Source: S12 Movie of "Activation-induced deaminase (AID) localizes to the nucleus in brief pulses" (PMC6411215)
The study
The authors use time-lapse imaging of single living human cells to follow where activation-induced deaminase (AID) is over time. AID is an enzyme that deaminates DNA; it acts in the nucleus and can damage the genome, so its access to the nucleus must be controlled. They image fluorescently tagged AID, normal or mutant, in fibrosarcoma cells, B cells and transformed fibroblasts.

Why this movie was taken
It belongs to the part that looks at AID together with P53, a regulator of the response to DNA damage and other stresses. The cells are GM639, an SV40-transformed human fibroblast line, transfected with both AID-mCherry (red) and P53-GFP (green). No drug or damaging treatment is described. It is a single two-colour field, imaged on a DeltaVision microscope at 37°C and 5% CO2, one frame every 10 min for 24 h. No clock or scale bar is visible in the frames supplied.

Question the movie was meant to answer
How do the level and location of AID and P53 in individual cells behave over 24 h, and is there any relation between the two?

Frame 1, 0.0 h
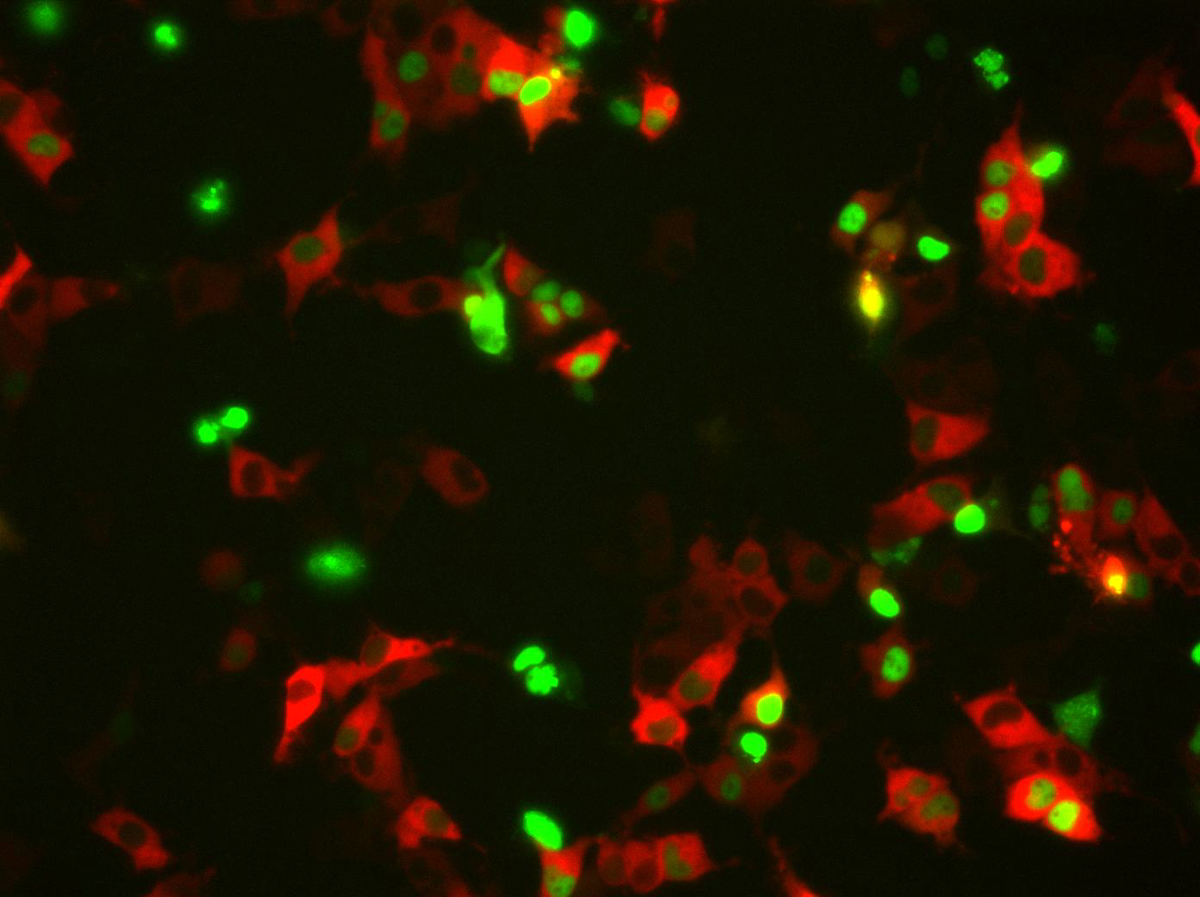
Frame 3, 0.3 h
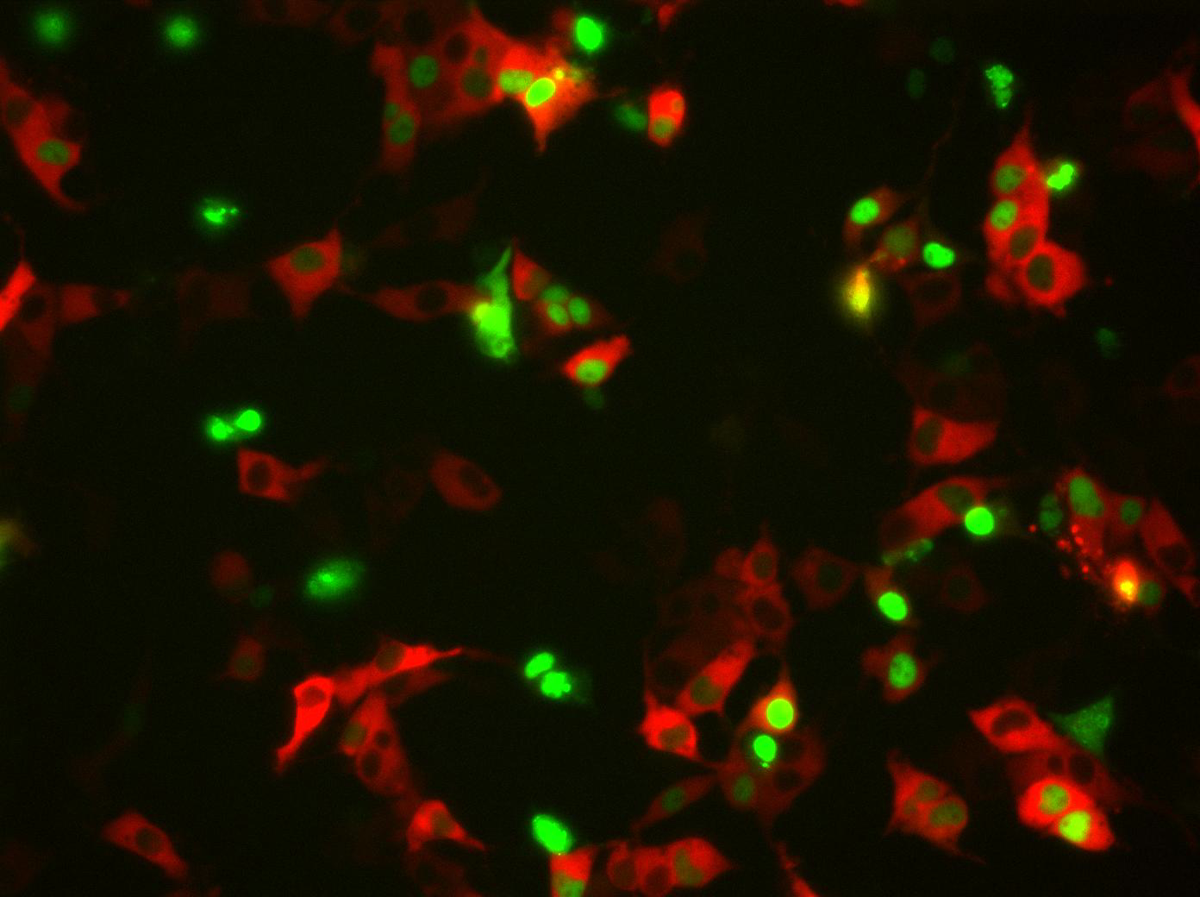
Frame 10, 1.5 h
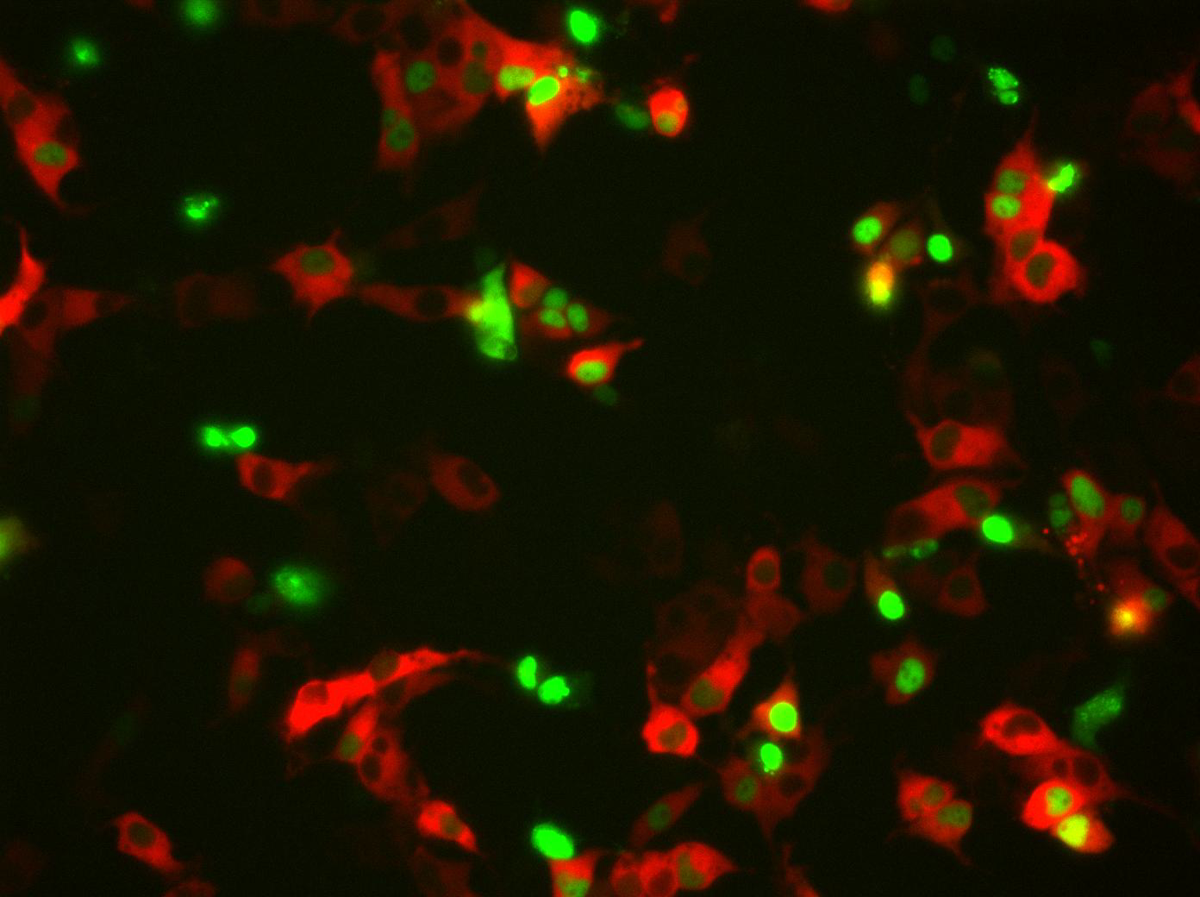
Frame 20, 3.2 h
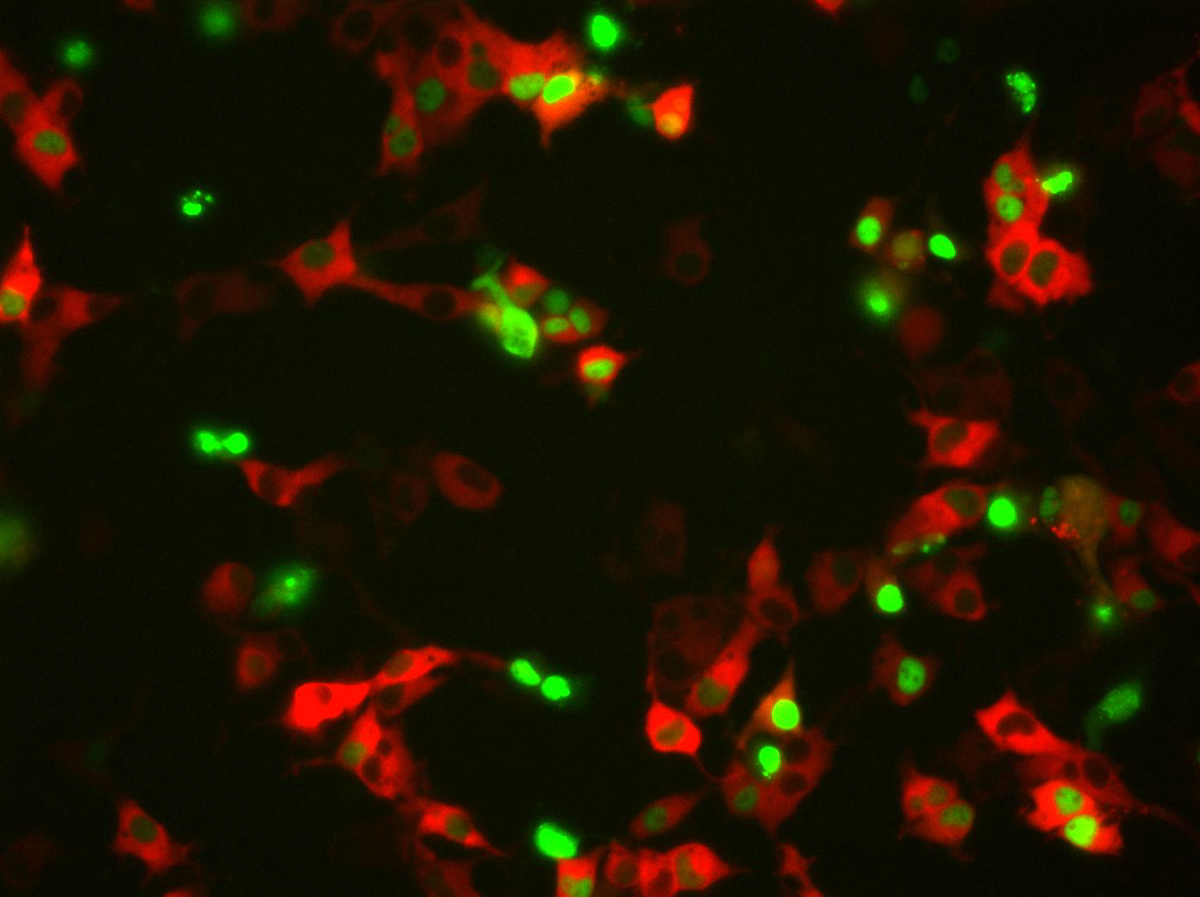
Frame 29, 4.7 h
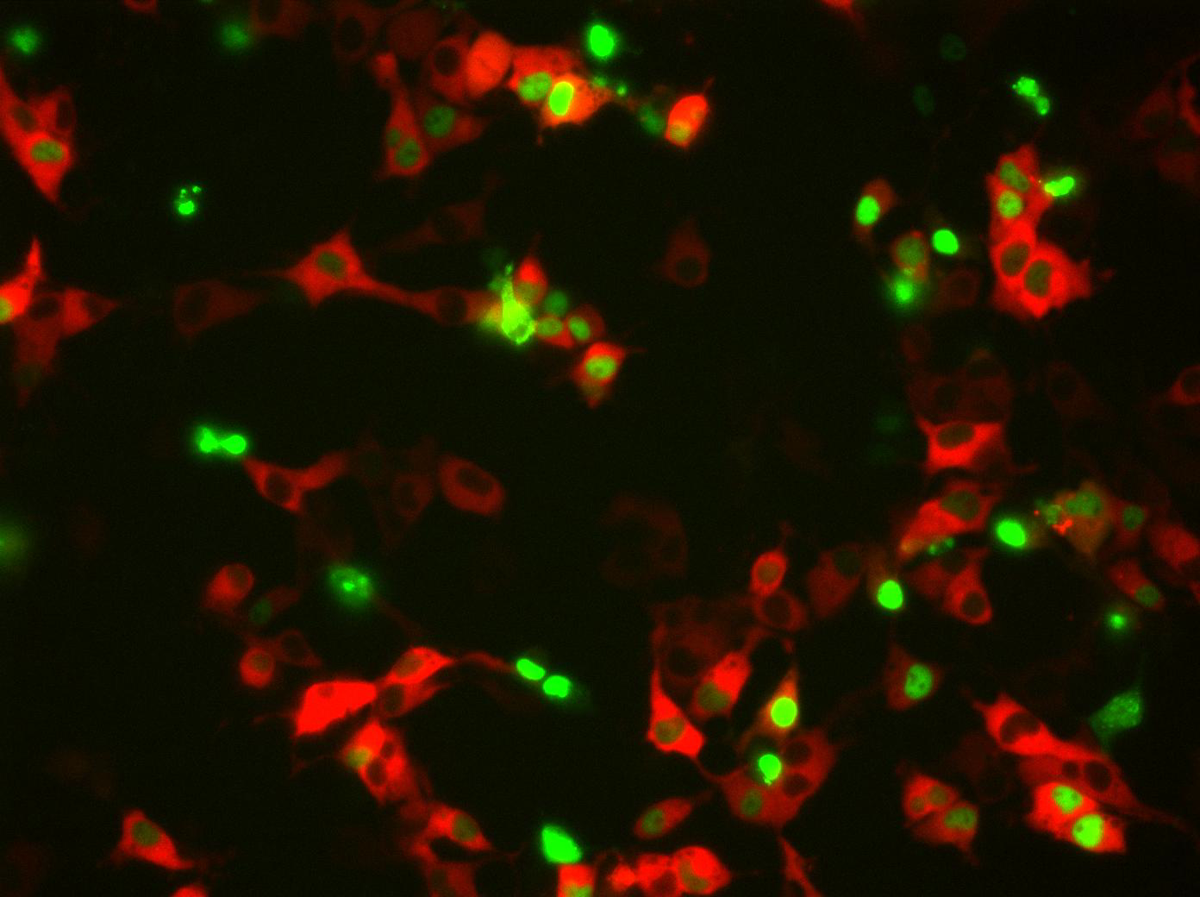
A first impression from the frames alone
AID briefly fills an intact interphase nucleus (about 30 min) while P53-GFP stays nuclear. Seen: the nucleus is darker than the cytoplasm until 2.8 h. AID-mCherry fills it at 3.0 h, stays level at 3.2-3.3 h and is excluded again by about 3.5 h. The cell neither divides nor dies, and its faint P53-GFP stays nuclear. Established: AID shuttles, so its steady state depends on import, CRM1 export, retention and nuclear degradation. Inference: because P53 is not released, a general envelope leak is less likely, and a pulse-like switch in AID import, export or stability is favoured. This would be regulated, time-limited access of a mutator to the genome.

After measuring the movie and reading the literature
Published AID nuclear pulse; P53 partly leaves too
A DNA-mutating enzyme briefly floods one cell's nucleus, an event the authors already report, but in all 5 such events measured with P53 the nuclear P53 drops at the same moment (and in 4 of 5 it shows up in the cytoplasm), which suggests, without proving, a temporary opening of the nuclear barrier and not selective entry of the enzyme.

What cannot be tested comes first: these movies carry no rupture marker and no inert reporter, so the mechanism below is inferred.

The event is real. In one small AID cell at lower centre of S12, the nucleus is darker than the cytoplasm to frame 17, begins to fill at 18, equals it at 19-20 (ratio 1.06 and 0.98, baseline about 0.44), and excludes AID again at 22. A neighbouring nucleus is flat. The cell neither divides nor dies.

It is not new. The Fig 6 legend names this cell and these frames as Cell 1, and Fig 6A plots it.

The submitted interpretation rested on P53 not being released. Here P53-GFP is faint, yet nuclear P53 dips 19% and 13% below trend at frames 19 and 20 (scatter 3.8%). No gain in the cytoplasm is resolved, so this cell alone cannot decide.

Across the events measured, a nuclear protein falls in the frame of AID entry in 6 of 6 (4 cells, 3 movies): P53-GFP in 5 of 5, AID-F193A in 1 of 1. Cytoplasmic signal rises in 5 of 6, all but the S12 cell. In S13 the four drops are 12, 16, 24 and 39%, and the spill is visible at frames 81 and 90. In S10, nuclear F193A goes 58 to 40 as its cytoplasm goes 14 to 26; the paper reports that synchrony and leaves its mechanism open.

Abrupt two-way mixing followed by re-sorting is how envelope rupture is scored in HT1080 cells. I put rupture at about 65%. A change in pore permeability would look the same.

Measurements against it: P53 loss is partial; the AID ratio slightly exceeds 1 in 3 of 6 events; two S13 ratios are clipped by saturation; cytoplasmic P53 in S13 cell 2 rises again at frames 95-98 with no AID entry; a small AID rise in cell 3 at frame 107 has no spill, and nuclear P53 there was already falling before frame 109; an unmeasured pulse at frames 15-17 shows no obvious spill. A neighbour used as control moved by 5%. Events were not sampled blindly.

In the S12 cell, P53 was rising before the pulse (12.3 to 19.3 counts, frames 1-17), so in this one cell the rise does not start with it.

Conclusion: an already published event, with an unsupported selective-entry mechanism. The useful remainder is that P53 partly leaves the nucleus. An inert NLS reporter with a lamin or BAF marker in pulsing cells would decide the cause.

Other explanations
Regulated pulse of AID import, export or stability (first reader; the paper leaves mechanism open): about 18%. For: brief, reversible, most P53 retained, ratio can exceed 1, cytoplasmic P53 also changes without AID entry. Against: nuclear proteins drop in the same frame in 6 of 6 events, and F193A lacks CRM1 export.
General temporary change in transport or pore permeability without a tear: about 14%. For: gives the same two-way mixing. Against: no trigger known; no test here separates it from rupture.
Cytoplasm thickening over the nucleus, rounding or defocus: about 3%. For: widefield; the S13 cell 3 nucleus looks blurred at frame 81. Against: the ratio more than doubles in S12, a neighbour nucleus is flat, and in S13 cell 3 the P53 spill persists when the nucleus is sharp again (frames 83-86).
Mitosis or death: not seen in the S12 cell (one intact P53 nucleus, alive to frame 145).

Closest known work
PMC6411215 (source, opened): same cell and frames, reported as an AID nuclear pulse. Left as new: the drop and spill of P53-GFP at the pulse and the rupture reading.
PMC8657813 (passages opened): nearest for mechanism. HT1080 cells; transient envelope rupture scored as abrupt drop of nuclear mCherry-NLS with cytoplasmic gain, then recovery. Same signature; differs in using an inert NLS reporter, in raising event frequency with reversine or constrictions, and in having no AID or P53.
PMC5896979 (passages opened): HT-1080 rupture and repair in confined migration by NLS-GFP; same readout, different trigger.
PMC8750110, PMC9617480, PMC11445188: search openings only. Searches pairing AID or APOBEC with rupture found no paper explaining AID pulses this way; the search is limited to titles and abstracts of open papers.

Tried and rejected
First inspected the wrong spindle cell at about (660,833): its nucleus stays dark. Looked for P53 gain in the S12 cytoplasm: not detectable. The fixed-offset cytoplasm patch for S13 cell 3 left the cell at frames 70-71 and 89-99; those values were discarded. The S13 binucleate neighbour is an imperfect control: at frames 80-81 nuclear P53 132 to 126 (-5%), cytoplasm 5.6 to 7.8, then 9.2 at 82, perhaps ring overlap with the leaking cell; it still sets a floor of about 5% on what can be called a drop. Unmeasured: S13 cell 3 frames 15-17, an S13 bottom cell at frame 15, the S12 neighbour at frames 7-10, and all of S1 and S6. No analysis calls remained to add them. A check failed (import error).

